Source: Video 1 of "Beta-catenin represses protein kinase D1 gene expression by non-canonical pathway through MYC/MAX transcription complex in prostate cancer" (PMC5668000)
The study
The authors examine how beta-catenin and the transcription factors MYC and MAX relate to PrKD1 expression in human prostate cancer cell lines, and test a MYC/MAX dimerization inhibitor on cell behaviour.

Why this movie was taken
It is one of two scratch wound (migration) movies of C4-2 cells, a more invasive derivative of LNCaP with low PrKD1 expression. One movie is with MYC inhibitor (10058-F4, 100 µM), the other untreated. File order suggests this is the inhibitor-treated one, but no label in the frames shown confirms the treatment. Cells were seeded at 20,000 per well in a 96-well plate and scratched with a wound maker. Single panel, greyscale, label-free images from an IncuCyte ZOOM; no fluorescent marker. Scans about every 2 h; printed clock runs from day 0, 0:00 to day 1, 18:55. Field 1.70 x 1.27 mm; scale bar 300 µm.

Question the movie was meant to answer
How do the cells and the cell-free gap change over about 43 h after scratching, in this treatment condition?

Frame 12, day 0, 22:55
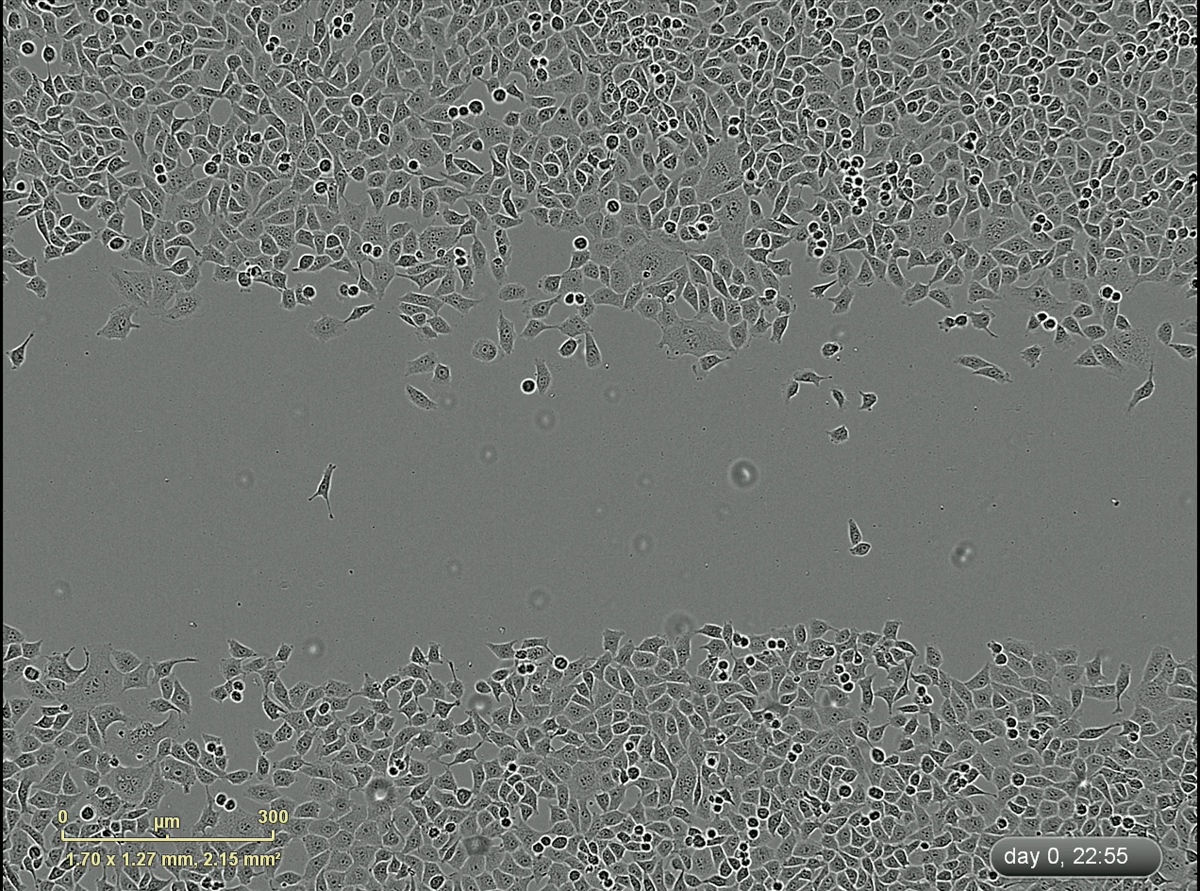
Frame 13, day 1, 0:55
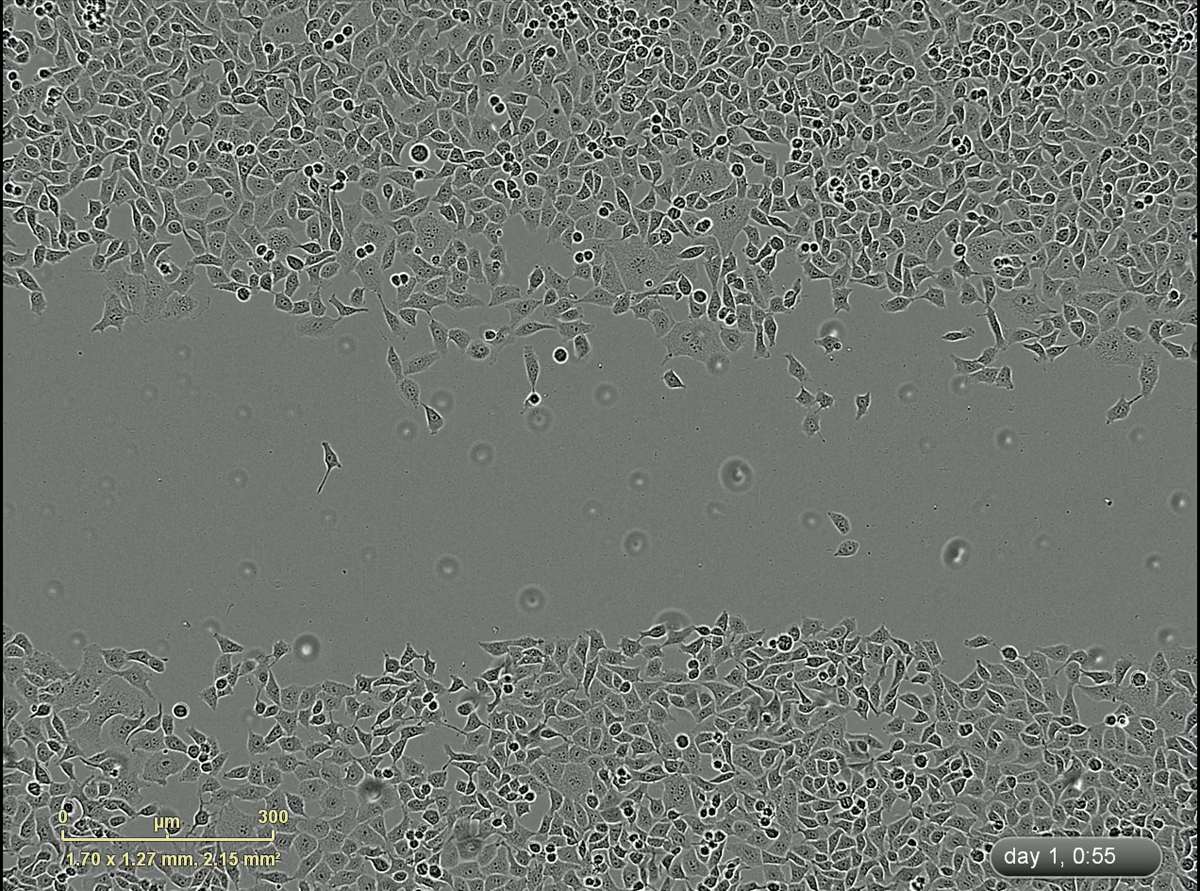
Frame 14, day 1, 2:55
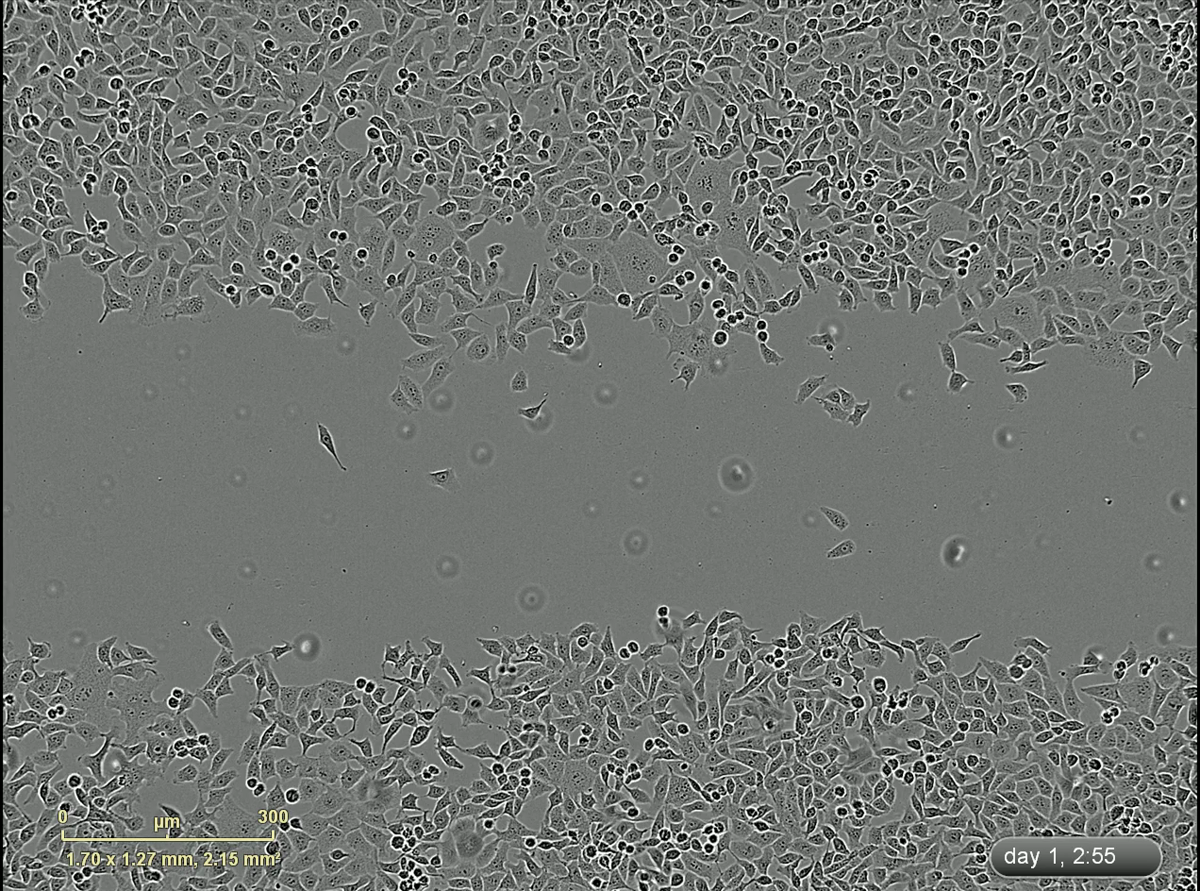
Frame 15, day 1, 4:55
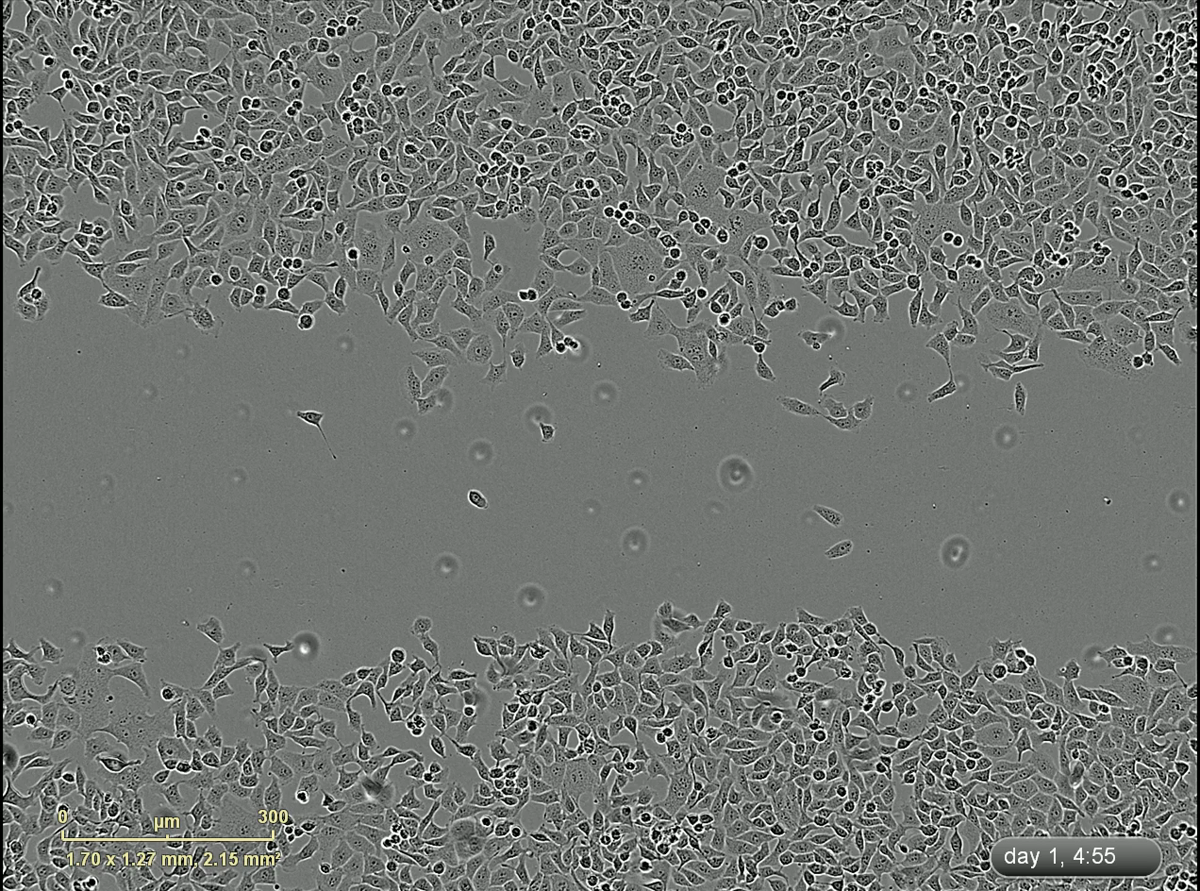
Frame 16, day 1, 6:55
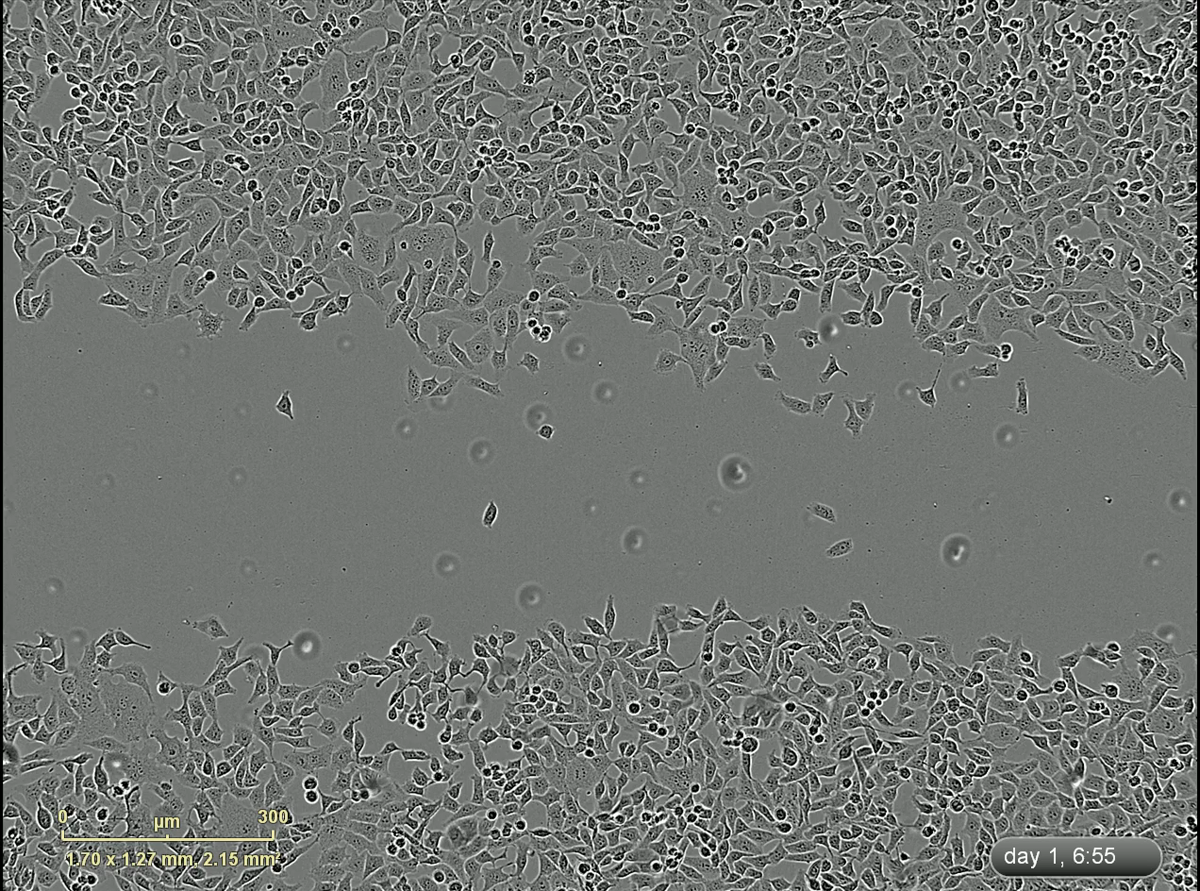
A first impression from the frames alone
Margins stay slow even where the population is dense, so low density alone may not explain poor closure. Frames: the stretch that enters view at 22:55 is almost continuously covered and contains many round cells and doublets, yet over the next 20 h its lower margin hardly advances and its upper margin gains mostly single cells. By my earlier measurements, the gap over the shared stretch narrows from about 435 to 355 µm after 22:55, against about 330 to 125 µm in the untreated well. Inference: the lower starting density could explain the first 18 h, but it explains slow closure less well once this stretch is packed. Division and crowding seem uncoupled from outward advance, as if cells lack directed protrusion or the ability to push neighbours forward.

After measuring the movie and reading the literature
MYC-inhibitor wound stays slow even where cells are dense
In the one well treated with a MYC inhibitor, wound edges advanced about half as fast as in the one untreated well, mostly also where similar numbers of cells sat behind the edge, while the treated sheet opened holes instead of becoming more crowded.

First, the limit. There is one treated and one untreated well, so the replicate test this finding needs cannot be run. What follows describes two wells; that the drug is the cause is inferred.

When a wounded sheet closes slowly, the first suspicion is too few cells behind the edge. The reader noted that after 22:55 the treated C4-2 well is nearly continuous, yet still closes poorly. That holds. The gap goes from 446 to 346 µm, against 354 to 146 µm untreated; in the newly seen half, 417 to 309 against 334 to 133. Images are stable after the shift both wells share, and five margin settings agree in direction.

I then divided each well's margins into 20 segments. All 20 treated segments move slower than the untreated median (mean 2.5 against 5.1 µm/h). Matched for cell density within 200 µm of the edge, treated is slower in 8 of 10 pairs; within 300 µm, in 5 of 6. The pairs that reverse, and the fact that only 3 of 20 treated segments reach the untreated median density, leave some room for density, more so for cells lying deeper. Neither well shows faster edges where cells are denser. So low local density is a poor main explanation here.

The proposed mechanism fares less well. The treated sheet does not keep filling up: detected cells rise 13%, against 28% untreated, and round cells are commoner untreated. By eye, flat touching cells give way to small, spiky, separated ones. Holes in the sheet at least double in all nine settings tried, with little change untreated. Successive frames grow more alike in the treated well, also after matching contrast and cover, which suggests that cells slow down everywhere. This is not tracking, and some edge cells still extend. A general loss of spreading and motion with reduced growth fits better than a specific failure to push neighbours forward. Protrusion, pushing and division were not measured.

The paper already reports that the inhibitor lowers proliferation, migration and invasion. Its Fig. 3F plots confluence, which mixes movement, growth and spread area; I found no density match or mention of the sheet opening there or in the supplement. This well's rising confluence does not follow the flat plotted mean, a mismatch I cannot resolve. In PC3 cells 10058-F4 alone slowed closure slightly. ATP depletion by MYC inhibitors in HL60 cells is a possible, untested cause. The density match is a modest addition to an expected result.

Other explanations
1) Low density alone. For: the treated well is sparser throughout (880 against 1293 detections at the start; 1659 against 1927 cells/mm2 of sheet at 22:55), only 3 of 20 treated segments reach the untreated median density, and 2 of 10 pairs reverse. Against: 8 of 10 matched pairs, no speed-density slope in either well. About 12% as main cause after 22:55; pressure from cells deeper than 300 µm is not excluded.
2) The reader's mechanism: a packed, dividing sheet lacking directed protrusion or pushing. For: some treated edges are slow at 97% starting cover. Against: the sheet opens, net growth is low, and round objects are commoner untreated. Protrusion and pushing were not measured, and divisions were not counted. About 10%.
3) Medium exhaustion, or disturbance at the plate re-seating. For: the change develops after it. Against: the denser untreated well had the same shift and does not open up. About 7%.
4) Well-to-well variation unrelated to drug. Against: paper Fig. 3F with error bars shows lower treated confluence. About 5%.
5) Segmentation artefact. Against: five margin settings keep treated slower in 10 of 10 half-field comparisons. Weakness: cell points were checked by overlay only and some fall in empty holes, which would inflate the treated count late. About 1%.

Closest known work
Nearest: PMC5668000, the source (opened): same cells, drug and assay, slower migration and growth. Left as new: edge speed compared at matched local density, and the opening of the sheet, in one well per arm.
Nearest other paper: PMC9830436 (opened): PC3 cells, wound assay; 10058-F4 alone only slightly inhibited migration over 24 h (its Fig. 1 states 25 µM), strong block only with DON. Same drug and cancer type; different line, probably lower dose; no density control in the passages read.
PMC4506581 (opened): PC-3 in IncuCyte ZOOM; closure data alone cannot separate motility from proliferation. Same measurement problem, no MYC inhibitor.
PMC4599242 (opened): MYC inhibitors including 10058-F4 deplete ATP and arrest the cycle in HL60 cells. Possible mechanism; no adherent migration in the passages read.
PMC8507273 (opened): 10058-F4 IC50 45 µM in H1299, so 100 µM may be toxic.
PMC4160551 (opened): ovarian cells; antiproliferative; word search found no migration assay.

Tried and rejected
Not runnable: replicates, growth-blocked wells, treatment timing, reliable single-cell tracking at 2 h spacing. First gap mask split at untreated frames 21-22 because a flat cell bridged the gap, exaggerating closure; corrected in a check. Early-window speeds not relied on: settling cells, untreated upper edge hardly in view, a hole merging with the gap. They did show a smaller treated deficit (6.1 against 8.6 µm/h). Whole-frame shift correlation rose in the treated well but mixes in sheet shape, so patch similarity with null, then contrast and cover matching, was used. Dark round objects were not accepted as mitoses. Single best-matched margin (treated 1420 cells/mm2, +48 µm; untreated 1312, +89 µm) was chosen after seeing the data, so the paired test replaces it as main evidence. Net cell gain varies with detector setting: 9-18% treated, 26-31% untreated.

